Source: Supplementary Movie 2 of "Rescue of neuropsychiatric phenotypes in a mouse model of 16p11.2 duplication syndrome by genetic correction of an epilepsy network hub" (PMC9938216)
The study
The authors use a mouse model of the human 16p11.2 duplication, a copy number variant linked to autism, schizophrenia, intellectual disability and epilepsy, to study proteins, neuronal network activity and behaviour.

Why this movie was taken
It is part of the comparison of network-level glutamate signalling between genotypes. Primary cortical neurons from embryonic mice, 17-22 days in culture, carry the virally delivered glutamate sensor Syn-iGluSnFR, expressed only in neurons (brighter when extracellular glutamate rises). Left: wild type (+/+). Right: 16p11.2 duplication (dup/+). Top row: sensor fluorescence in green. Bottom row: apparently the same fields in a false-colour intensity scale, blue low to red/white high (no colour key given). Widefield epifluorescence, 10x objective, 20 frames per second; the printed clock runs from 0.00 to 12.50 s. No scale bar. The recording is probably of spontaneous activity without added drug, but the caption does not say so.

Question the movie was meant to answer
How does the glutamate signal change over time and across the field in each culture, and do the two genotypes differ?

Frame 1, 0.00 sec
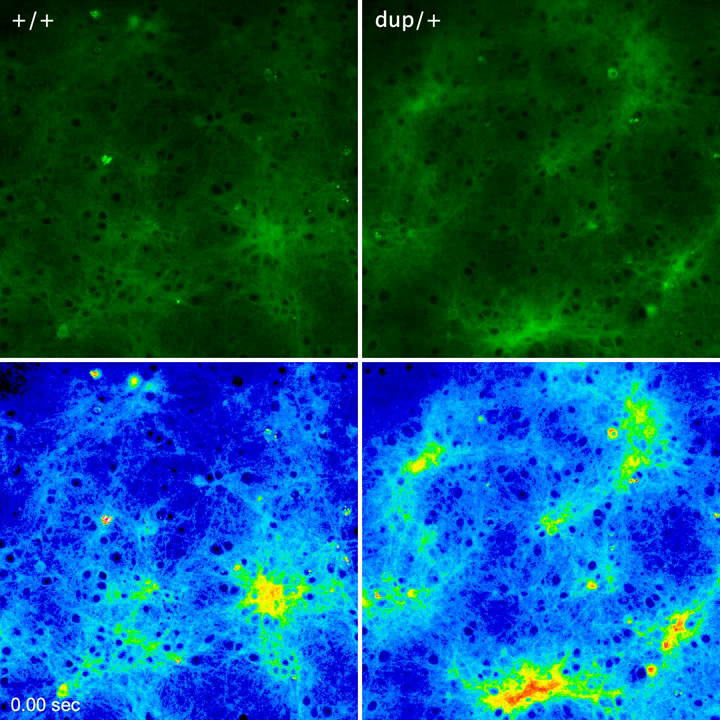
Both cultures are mature cortical networks in which excitatory neurons release glutamate onto a dense mat of axons and dendrites, normally alongside inhibitory interneurons and astrocytes that this sensor does not mark. Syn-iGluSnFR sits on the outer face of the neuronal membrane and reports glutamate that reaches the extracellular space. Single release events are cleared within milliseconds, largely by astrocyte transporters, so at this magnification a visible rise would mostly reflect many synapses releasing together. In other cortical cultures of this age, recurrent excitation produces spontaneous network-wide bursts separated by quiet periods. The movie asks whether the duplication alters the size, timing or spread of such events.

At time zero, both networks are probably between bursts: sensor signal is low over most of the neurite mat, and fine processes remain visible around dark round profiles, probably cell bodies whose interiors lack surface sensor. The brighter patches, one main star-shaped one in wild type and several in dup/+, follow what look like converging neurites, so they probably mark dense membrane or strong expression more than active release. The few compact bright spots may be strongly expressing or unhealthy cells, or debris. Dup/+ has more high-signal patches, but resting brightness also depends on viral expression and cell density, so only changes over time can reveal glutamate signalling.

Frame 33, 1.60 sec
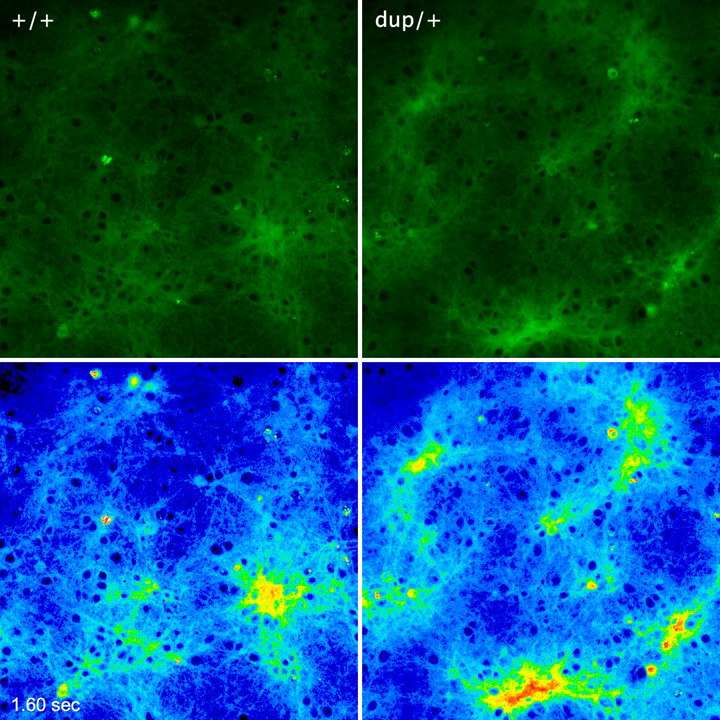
Neither network fires a visible burst during these 1.6 seconds: sensor signal stays flat across the neurite mat in both wild type and dup/+, with no rise larger than flicker. Because the bright patches keep the same shape and level, they fit the earlier reading of dense neurite membrane or strong sensor expression, since glutamate released in bursts would be cleared and the signal would fall. A steady local glutamate level cannot be excluded, but is less likely.

Quiet here means no large synchronous release, not silent synapses. Scattered vesicle release and sparse firing probably continue, too small and brief to see at this magnification and 20 frames per second. In other cortical cultures, inhibition and recovery of vesicle pools and excitability after a previous burst hold networks in such pauses. So far, the two genotypes differ only in resting pattern, which says nothing yet about glutamate signalling.

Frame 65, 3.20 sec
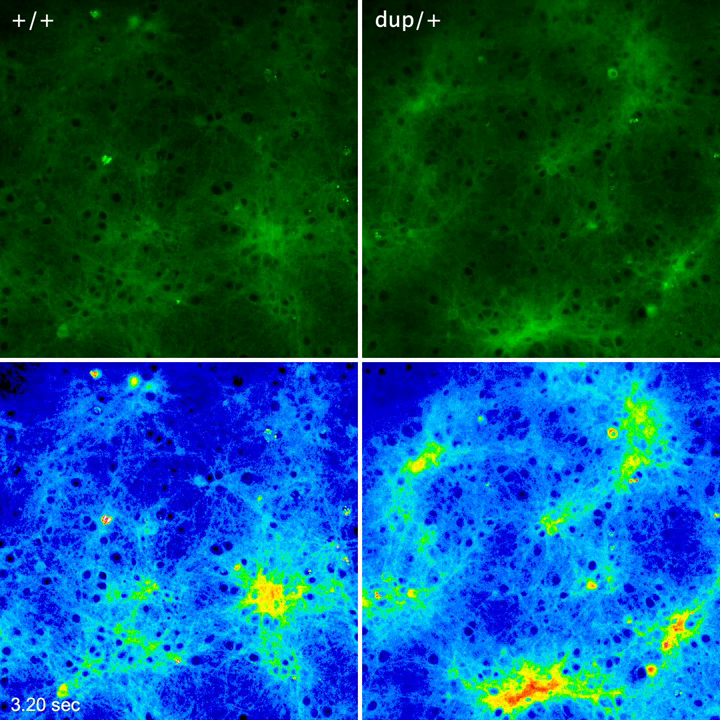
The wild-type network fires a faint, network-wide glutamate event, while dup/+ stays between bursts. Wild-type sensor signal begins to lift near 1.70 seconds, peaks around 1.90 at about 5% above rest, and falls by half within roughly 0.3 seconds. Only a trace remains at 3.20. The star-shaped patch and the lower neurite mat gain most, but the whole field rises together, with no resolved front, so many synapses are probably releasing glutamate almost at once.

The small size suggests that few neurons fired, that each fired only briefly, or that the field's share of a larger event was weak; the sensor cannot separate these. In other cortical cultures, large and small population bursts often occur in the same network (PMC1420316). Uptake and sensor unbinding then bring the signal down.

Dup/+ shows no rise for its first 3.2 seconds, so whatever scattered firing persists there is not recruiting the network. Wild type being first to fire shows that it is excitable, but says nothing yet about genotype.

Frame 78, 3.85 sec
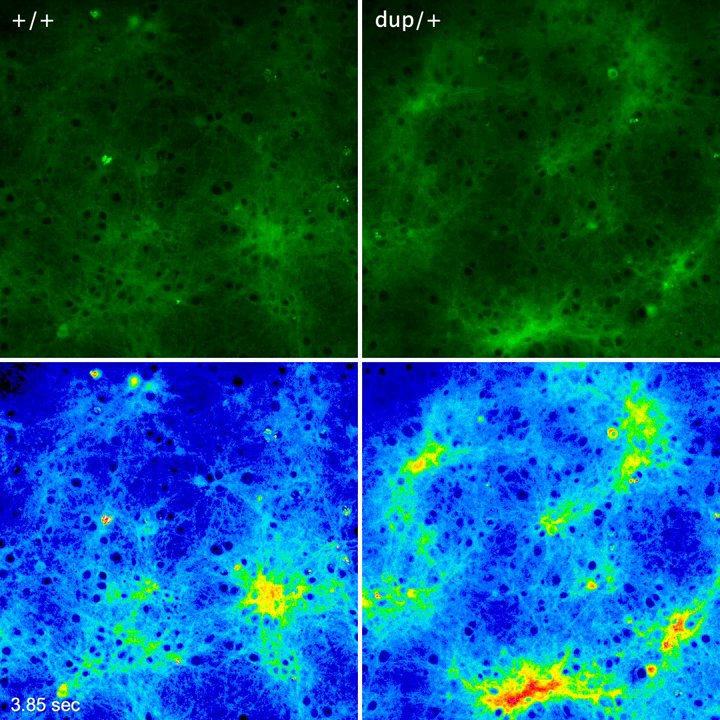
The dup/+ network may be starting to release glutamate synchronously. After holding steady for most of this interval, its sensor signal edges up in the latest frame across several separated parts of the neurite mat, most clearly in the dense patch near the lower edge and the weaker one at the left edge. The wild-type network stays at its resting level.

If the rise is real, recurrent excitation is probably recruiting many neurons within about a tenth of a second, so release is beginning to outpace astrocyte uptake. The already bright patches do not necessarily mark where firing began: with more sensor-bearing membrane, they would show a larger absolute increase for the same glutamate.

The change is small, and a brief fluctuation in illumination could also lift a whole field. A burst should keep climbing and then decay. One possible onset in one culture does not yet establish a genotype difference.

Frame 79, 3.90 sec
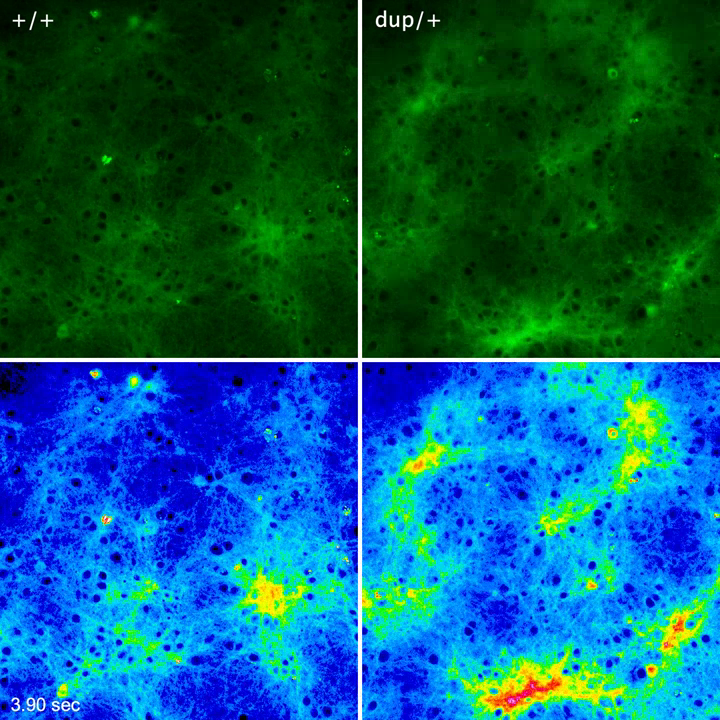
The dup/+ network is now very probably entering a synchronous burst. Its sensor signal climbs again within 50 milliseconds, both in the dense patches and in the fainter mat between them, as neurites along the upper-left arc, the top edge and the right side brighten together. This second step supports the onset suspected earlier. A lamp fluctuation is less likely, because the gain is uneven: the ring-shaped cell and the sparse zones rise proportionally less than the dense neurite patches, whereas a lamp would lift everything in proportion.

Glutamate release is probably outrunning uptake at many synapses as excited neurons recruit one another through AMPA and NMDA receptors. No travelling front is visible. Unmyelinated cortical axons typically conduct at a few tenths of a metre per second, so activity could cross much of this field within one frame, and the site of initiation may lie outside it.

The wild-type network remains at rest. The cultures are separate, so this difference in timing alone says nothing about genotype.

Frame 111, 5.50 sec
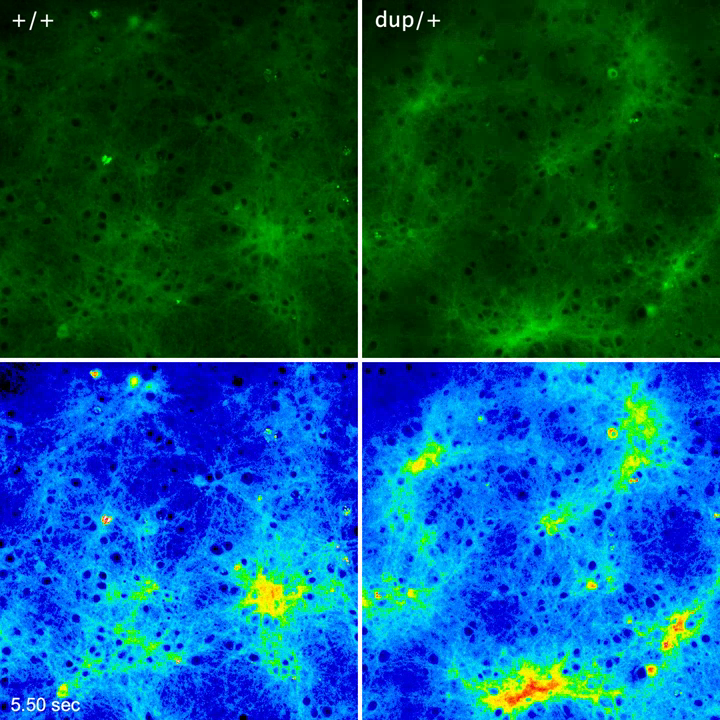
The dup/+ network has completed a synchronous glutamate burst and returned to rest, which confirms the onset inferred earlier. Sensor signal peaks around 4.10 seconds, in dense neurite patches and the mat between them, at about 15% above rest averaged over the field. It has lost half of that rise by about 4.35 and most of it by 4.7, and is essentially at its pre-burst level by 5.50. The event therefore lasts about a second.

Single release events decay within about a tenth of a second with this type of sensor, so a rise lasting several hundred milliseconds probably reflects repeated firing and release. Once release falters, uptake, mostly by astrocytes, clears the glutamate. Vesicle depletion, potassium currents and inhibition commonly end such bursts, but cannot be separated here. The patches recover their former outlines, supporting the view that they mark sensor-rich membrane.

The wild-type network stays at rest through this interval. This dup/+ burst is about three times as large, relative to rest, as the faint wild-type event near 1.90 seconds, but one event in each culture cannot establish a genotype difference.

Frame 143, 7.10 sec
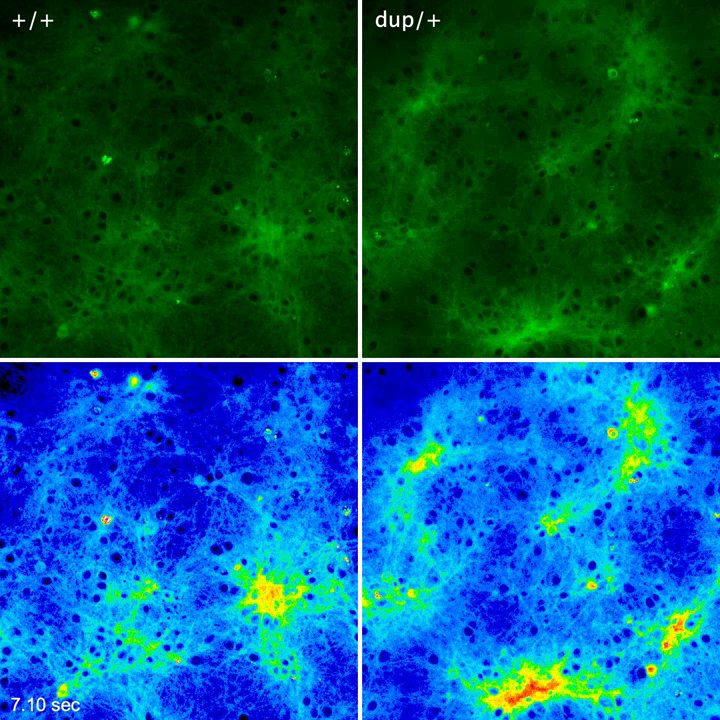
The wild-type network fires a second, very faint synchronous event, while dup/+ stays between bursts. From about 5.60 seconds wild-type sensor signal lifts across the whole field, most in the star-shaped patch and the lower neurite mat. It peaks near 5.75 at about 2% above rest and fades over roughly half a second. The same regions gained most in the event near 1.90, as expected if sensor density and shared wiring shape the response. About 3.9 seconds separate the two peaks. Recurrent excitation therefore does recruit this network, but weakly or briefly.

The dup/+ culture has been quiet for about 2.4 seconds since its burst ended, with no after-discharge and no slow residual signal, so uptake has kept pace with release at the scale this sensor can resolve here. In other cortical cultures, a burst is followed by a phase in which vesicle pools refill and slow potassium currents decay. That probably contributes to the silence, but dup/+ was equally quiet for over 3 seconds before its burst, so low spontaneous drive would look the same.

So far wild type has fired more often and dup/+ more strongly, on only three events.

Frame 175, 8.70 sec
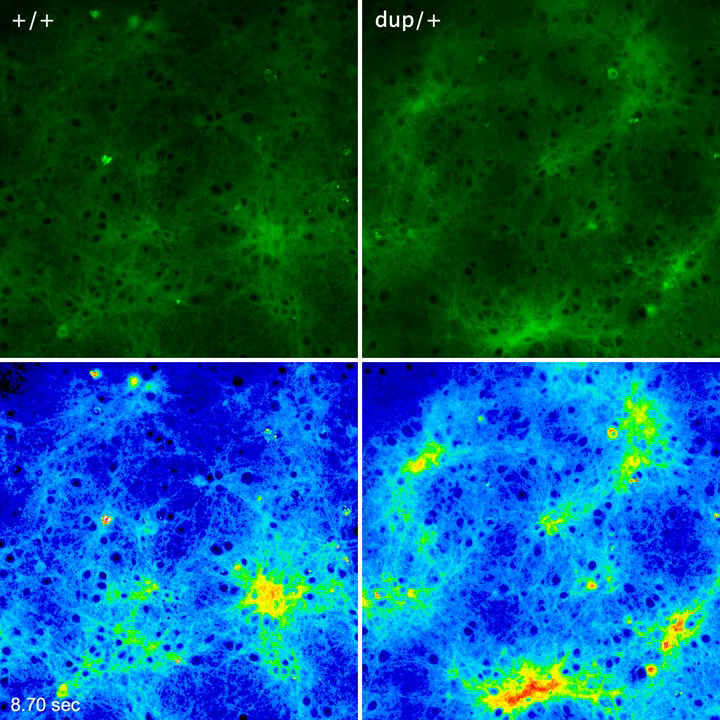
Neither network fires a visible burst in this interval: sensor signal stays flat across both neurite mats, apart from flicker. Even an event as faint as the last wild-type one would have stood out from a trace this level.

The dup/+ culture has now been quiet for about 4 seconds, slightly longer than the quiet seen before its burst. Its burst interval is therefore at least that long, and this culture is not firing in rapid succession. Vesicle pools probably recover substantially over several seconds, judging from other cultured neurons, so the continuing silence may increasingly reflect a wait for enough chance firing to recruit the network. Slow potassium currents or inhibition could still be holding it back, and the sensor cannot separate these.

The wild-type network has been quiet for about 2.9 seconds since its second event peaked, less than the 3.9 seconds between its first two, so its silence is no surprise and does not show lower excitability than dup/+.

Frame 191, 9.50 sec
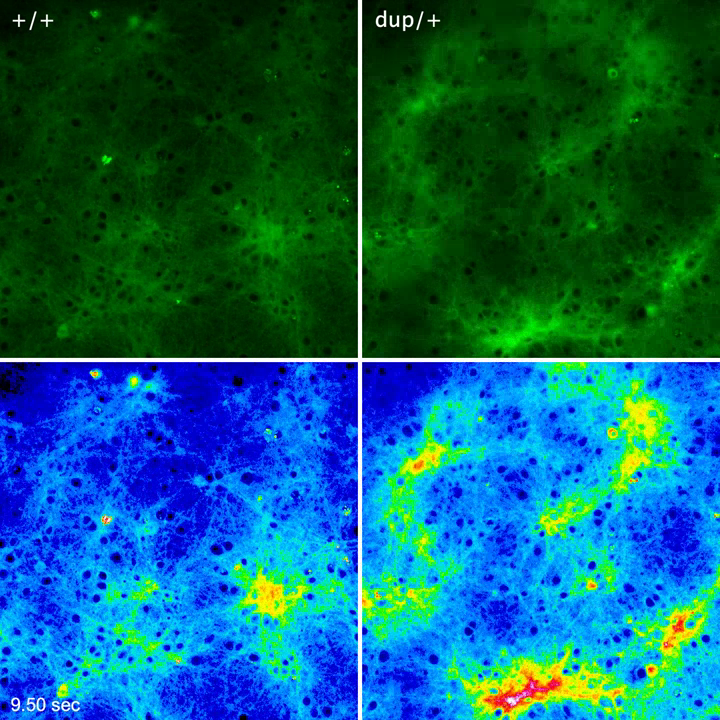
The dup/+ network has begun a second synchronous burst. Its sensor signal sits near the resting level until about 9.35 seconds, then is clearly up by 9.50 in the lower dense patch, the left edge, the upper-left arc, the top edge and the right side together. The ring-shaped cell and the sparse zones gain proportionally less than the dense neurites, so glutamate rather than lamp output is rising.

About 5.6 seconds separate the two onsets, with some 4.7 seconds of quiet between. Vesicle pools and excitability had therefore recovered enough for recurrent excitation to recruit the network again; chance firing or a pacemaker-like group of neurons could have triggered it. Much the same regions brighten as before, as expected if sensor density and shared wiring shape the response, and no front is resolved. Whether this burst matches the first in size is not yet clear.

The wild-type network stays quiet. Each culture has now repeated its events, wild type with two faint ones about 4 seconds apart, so repetition itself does not distinguish them.

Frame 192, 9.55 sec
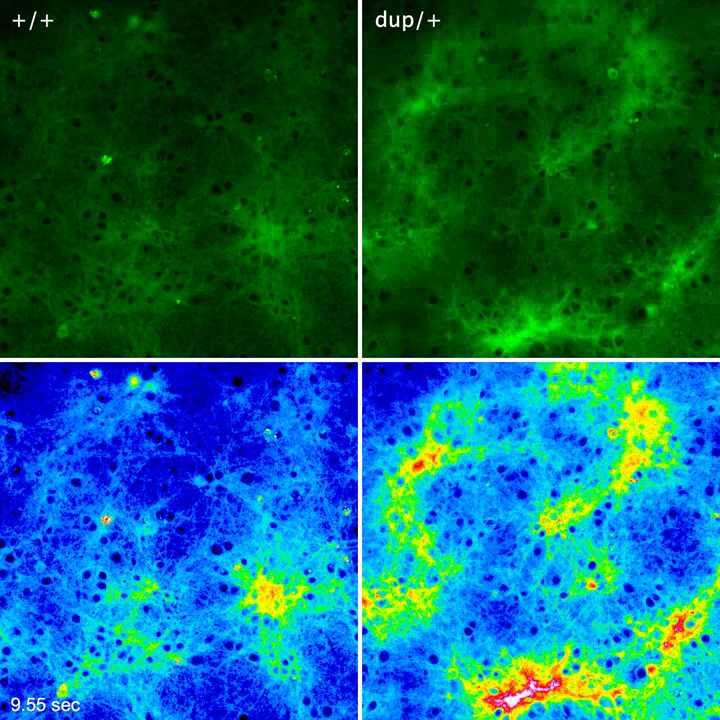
The dup/+ burst is still building: within 50 milliseconds, sensor signal rises further in the lower dense patch, upper-left arc, left edge, top edge and right-hand band, and more weakly in the mat between them. The ring-shaped cell gains too, but only about half as much in proportion as the dense neurite patches, so this second step again supports real glutamate release.

iGluSnFR-type sensors respond within milliseconds, so a climb across successive frames probably reflects release still outpacing uptake, as more neurons join or those already active fire repeatedly. Recurrent AMPA and NMDA receptor excitation probably drives this, as in the first burst, which also grew over several frames. At this point the signal, about 20% above rest over the field, already exceeds the peak of the first burst. The regions rise together, so no direction of spread can be read. The core of the lower patch is reaching the top of the intensity scale, so burst size is better judged from the other regions.

The wild-type network shows no clear change, so whatever excites dup/+ is confined to that culture.

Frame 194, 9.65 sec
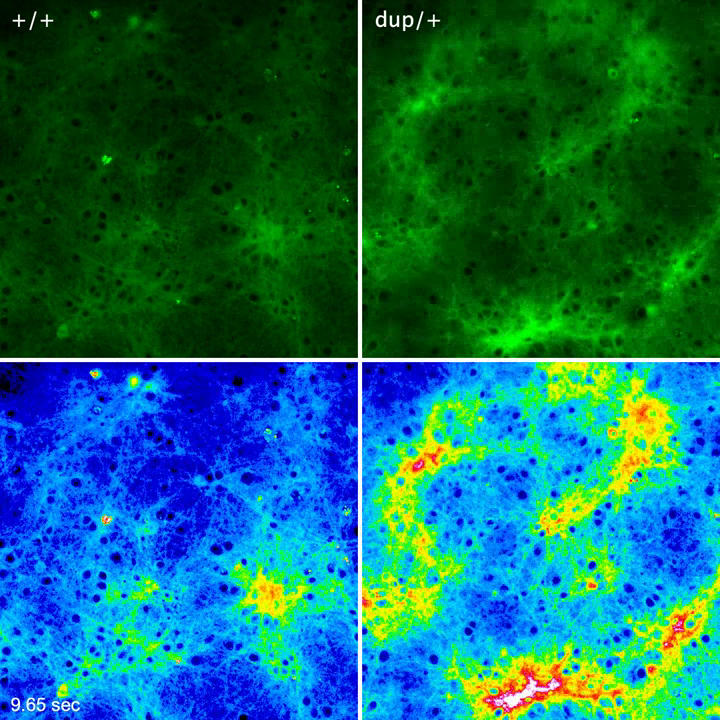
The dup/+ burst is still building, with glutamate release probably exceeding uptake for at least 150 milliseconds after the rise became clear. Sensor signal gains in each frame along the upper-left arc, the top edge, the upper-right mass and the right-hand band, though by less each time, and its brightest zones widen into neighbouring neurites. This widening need not mean spread: moderately sensor-rich membrane simply reaches a higher level as glutamate rises everywhere together.

A climb this long outlasts single release events, so neurons are probably firing repeatedly, perhaps sustained by slow NMDA receptor currents and by glutamate released out of step between synapses. The signal is already about twice as far above rest as at the peak of the first burst. The shrinking steps suggest that release and clearance are coming closer to balance.

The wild-type network may be beginning to release glutamate as well. Its signal has crept up in each of the last few frames, to about 2% above rest, most in the star-shaped patch. This is as large as its faint event near 5.75, but so gradual that an onset is not certain.

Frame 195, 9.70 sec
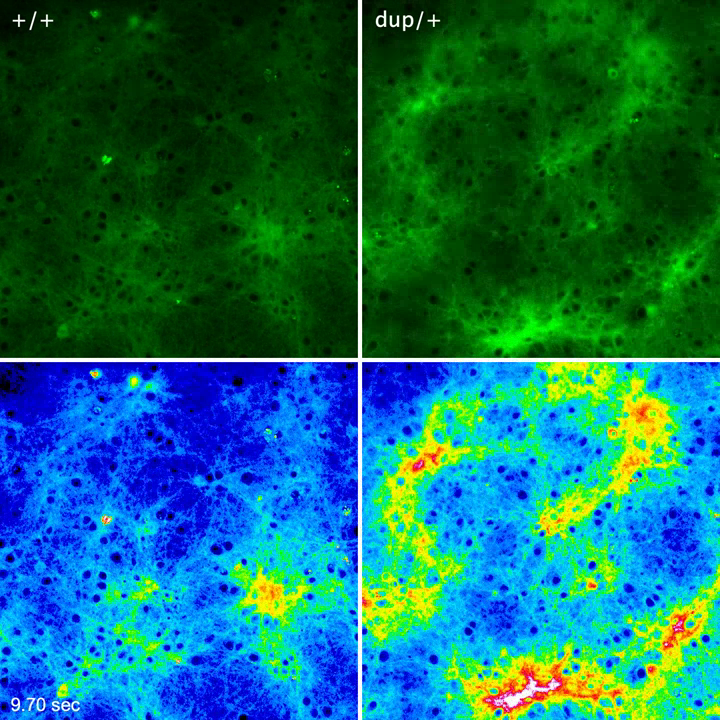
The dup/+ burst is level for the moment. Sensor signal in the upper-left arc, upper-right mass, left edge and right-hand band is almost the same as 50 milliseconds earlier, after steps that had been shrinking for three frames, and the mat between them holds its level too. Release and clearance are therefore roughly in balance.

A single synchronous release would already be decaying, so neurons are probably still firing and releasing glutamate, with fresh release replacing what astrocytes take up. Vesicle depletion, inhibition or potassium currents may be starting to cap the output, but one level frame cannot show which, and the core of the lower patch is too near the top of the scale to judge.

The wild-type network keeps lifting, now about 3% above rest, with the star-shaped patch ahead of the sparser mat. The steady climb over several frames fits glutamate release better than flicker, so this is probably the slow start of a third wild-type event.

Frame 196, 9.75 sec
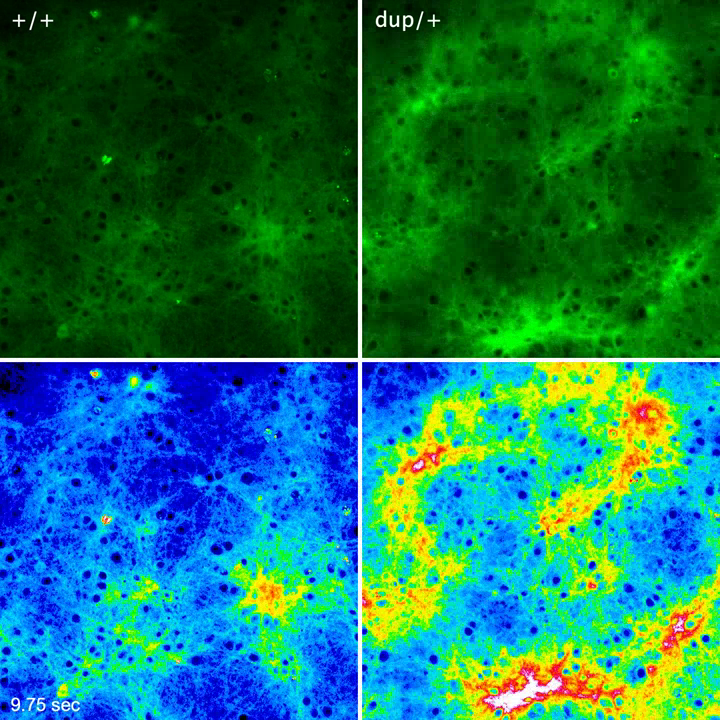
The dup/+ burst takes off again after its level frame. Within 50 milliseconds sensor signal jumps in the lower patch, upper-left arc, upper-right mass, top edge and right-hand band, and in the mat between them, by more than in any earlier frame of the burst. Release is strongly exceeding uptake about a quarter of a second after the rise became clear, so vesicle depletion, inhibition and potassium currents have not yet capped the burst.

A climb that slows over several frames, levels and then steepens suggests two volleys of firing, the second adding glutamate before the first is cleared. Wider recruitment, with neurons beyond the first group now drawn in, would look the same. The regions again rise together, without a visible front, and the sparse zone at the right gains least, probably because it holds less sensor-bearing membrane.

The wild-type network steps up as well, to about 5 to 6% above rest, most in the star-shaped patch and lower mat. It has now passed the size of its first faint event and is very probably entering a burst of its own.

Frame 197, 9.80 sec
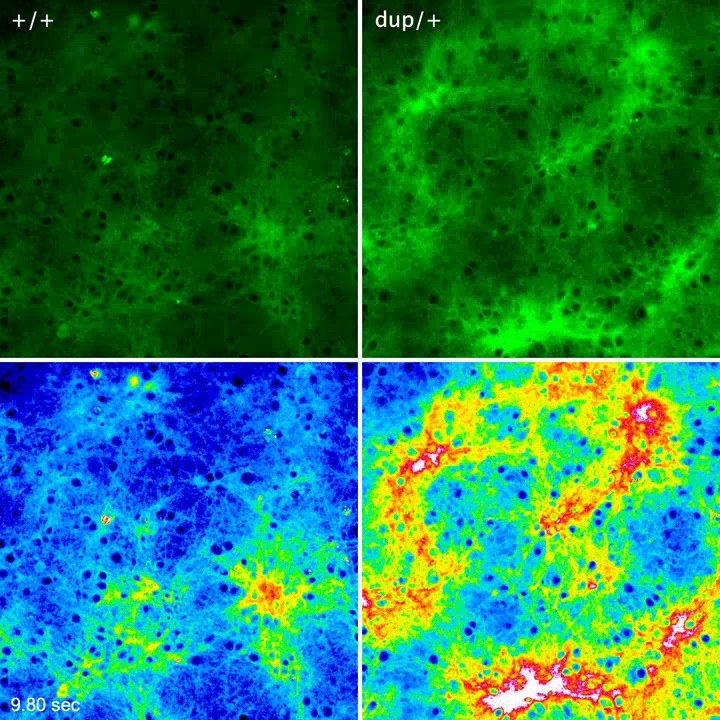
The dup/+ burst keeps growing, as sensor signal takes an even larger step in the upper-right mass, top edge, upper-left arc, left edge and right-hand band, and a smaller one in the mat between. Release has now outpaced uptake for most of the 0.3 seconds since the rise became clear, about as long as the first burst took to peak near 4.10 seconds. Two steep rises in a row make the level frame at 9.70 look like a brief pause between two volleys of firing, though that is not proof. Several dense patches now reach the top of the intensity scale, so the display will increasingly understate their peak.

The wild-type network is now clearly bursting too. Its signal reaches about 12% above rest, in the star-shaped patch, the lower mat and the upper-left neurites together, already more than twice the size of its first faint event. The compact bright cells gain less in proportion than the star-shaped patch, which fits synaptic release better than a lamp change.

